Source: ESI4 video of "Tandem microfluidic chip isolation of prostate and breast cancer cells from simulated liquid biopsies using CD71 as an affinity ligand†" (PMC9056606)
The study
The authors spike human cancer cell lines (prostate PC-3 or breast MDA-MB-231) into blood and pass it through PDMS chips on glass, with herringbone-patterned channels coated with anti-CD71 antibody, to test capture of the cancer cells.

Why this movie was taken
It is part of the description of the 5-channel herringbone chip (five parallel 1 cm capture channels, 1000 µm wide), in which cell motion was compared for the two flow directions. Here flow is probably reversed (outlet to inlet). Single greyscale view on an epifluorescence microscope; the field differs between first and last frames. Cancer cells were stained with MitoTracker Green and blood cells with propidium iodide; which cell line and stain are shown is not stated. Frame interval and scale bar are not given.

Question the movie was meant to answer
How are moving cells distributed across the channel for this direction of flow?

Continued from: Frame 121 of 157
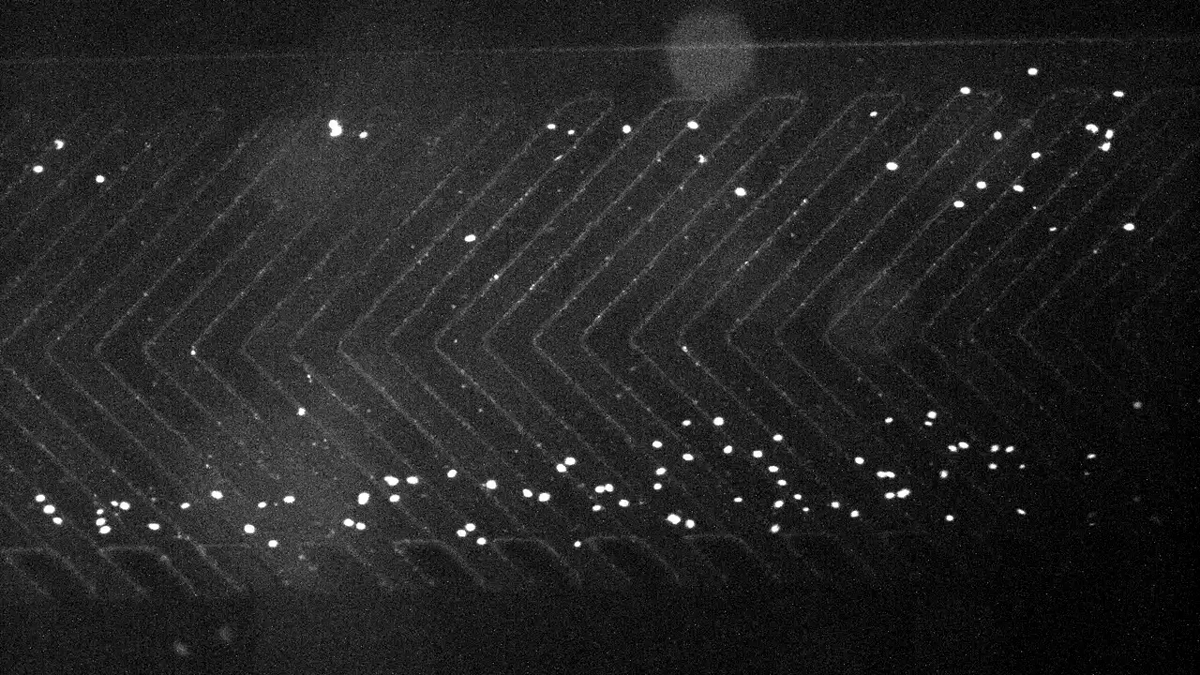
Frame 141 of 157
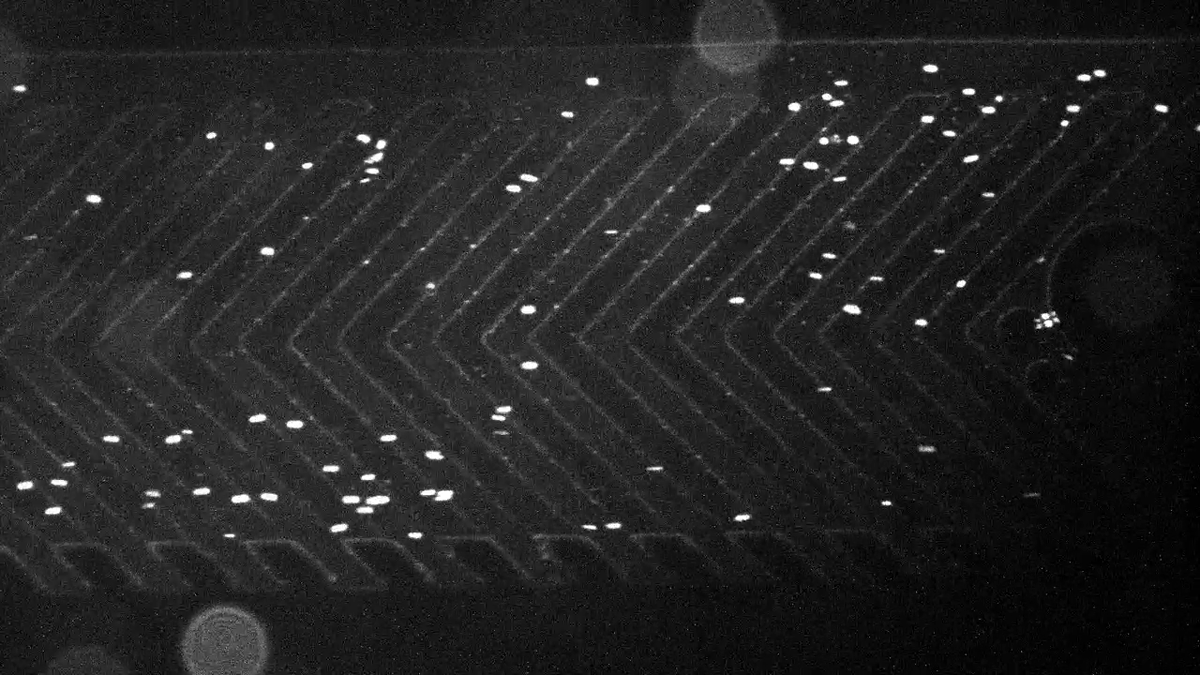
Near this upstream stretch, the cells are less sorted, with about a quarter still in the middle two-fifths of the channel and the clump-side population spread from the groove-free margin almost to the chevron tips. If the grooves build the two bands progressively, cells nearer the entry should look like this, though a new batch could too. The opposite band ends in a trailing edge with only scattered cells behind it, strengthening frame 121's uneven-delivery explanation.

While the field is nearly still, two cells straddling the midline advance side by side by nearly one groove repeat. They separate, each drifting toward its own half, and most other inner cells also step outward as they pass. This would clear the middle. Two slower cells do the opposite: on the clump side, each creeps along a groove edge toward the chevron tip at less than half the usual forward speed. They probably ride close to or inside the grooves, so inward flow at groove depth and outward flow away from it would explain both, as expected for counter-rotating circulation.

The small cell that had closed on the bright pair slips round it and moves on, so it was not caught. A compact group of cells stays fixed near the midline among circular outlines, probably bubbles. Trapping there is as plausible as CD71 binding, and bubbles could also distort the local flow. Part of a clump-side cluster also holds as neighbours slip past, with no clear new arrest.

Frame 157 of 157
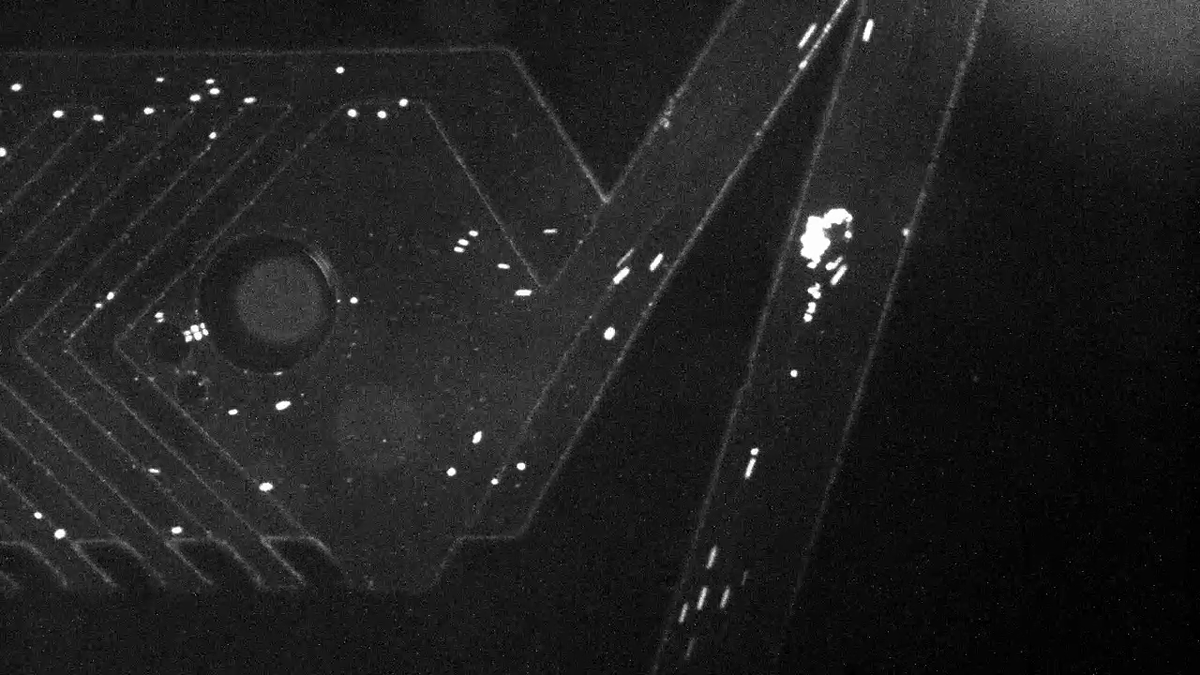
The feed branch delivers cells into the start of the capture lane, confirming that the movie has travelled upstream to the lane's entry. With the field now still and held cells compact, streaks reveal real motion: cells race down both narrow branches, then slow as the lane widens. Some round the inner corner and head for the grooves, while others drift slowly through the corner on the opposite side.

At the first grooves, several cells on the earlier clump side already lie close to the side wall. They approach the pattern slowly, then reach the usual lane speed over the grooves, about a seventh of a groove repeat per frame. Delivery around the corner therefore probably helps decide how many cells each half receives. It need not make the bands, however: other entering cells are still scattered across the middle and the opposite side, and at frame 141, a short way downstream, inner cells were stepping outward over the grooves. Entry bias followed by groove sorting fits both views.

In the neighbouring feed branch, a large clump, its short tail and a lone cell stay fixed as others pass. The clump curves around a dark void, possibly a bubble, and needs no grooves to persist; aggregation or lodging could hold it as well as CD71 binding. The compact group beside the round, bubble-like structure also holds. I see no clear new arrest.

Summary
Fluid carries stained cells, probably cancer cells, through a capture lane while the grooves steer them past antibody-coated surfaces. At frame 1, cells are leaving the lane through branching channels, already in two side bands around a sparse midline. The view then travels upstream along the whole lane. Over frames 29 to 39, cells swing sideways and return over about one groove spacing, with little net crossing once banded. Nearer the entry (frames 132 to 141), inner cells step outward groove by groove, while two slow cells creep along groove edges toward the chevron tips. Inward flow at the grooves and outward flow away from them would explain both. Slower disc-side cells edge wallward and faster ones inward in frames 41 to 56, but this does not hold in later stretches or the opposite band. Some cells and clusters stay fixed throughout as neighbours slip past; no arrest is seen. CD71 binding, nonspecific adhesion and lodging remain possible anchors. The denser band switches sides between frames 81 and 101, probably because delivery is uneven. At frame 157, cells enter from a branch, some rounding its corner. Frame interval is unknown, so rates cannot be given.

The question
For this flow, moving toward the chevron tips, cells travel mainly in two bands, one toward each side wall. The middle two-fifths of the channel holds about 26% of the cells near the entry (frames 133 to 139), 16% next (frames 105 to 120), and 6 to 12% farther down the lane. In the companion movie (file s003) flow runs the other way over the same pattern and the result is opposite: the middle holds about 57% of cells near the entry and 80 to 89% later. Uneven entry can tip the balance between the bands, but this reversal points to the grooves as the main cause. Elsewhere, V-shaped grooves steer settled particles and cells to the channel centre by near-groove flow (PMC8392838). In another companion (s001), cells are densest at the lane ends the tips point toward, probably the inlet side, so this movie is probably the outlet-to-inlet run. Depth is not resolved, and each direction is shown in one lane.

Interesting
1. Most clearly held cells lie in the disc-side half. The groove layer is offset by about a tenth of the channel width, leaving a groove-free margin there while grooves overrun the opposite wall; cells in the opposite band also travel more slowly. Misalignment might therefore create unequal capture sites. I am confident of the retention and offset, but not of the cause. Compare aligned and offset chips, with anti-CD71, isotype-control and uncoated surfaces.

2. Reversing the flow moves cells between the centre and the sides, so most probably ride at a shared depth, perhaps settled on one face. The reversal is clear; the depth is a guess. Track cells and density-matched beads in three dimensions at a fixed field, counting surface contacts.

3. A large clump persists in the groove-free feed branch (frame 157), and a small group sits beside a bubble-like structure. Cells may aggregate or lodge before meeting grooves, lowering or mimicking capture. Retention is clear, its mechanism uncertain. Degas and filter the sample, label each cell type separately, and test whether the clumps disperse with DNase, chelators or higher shear.

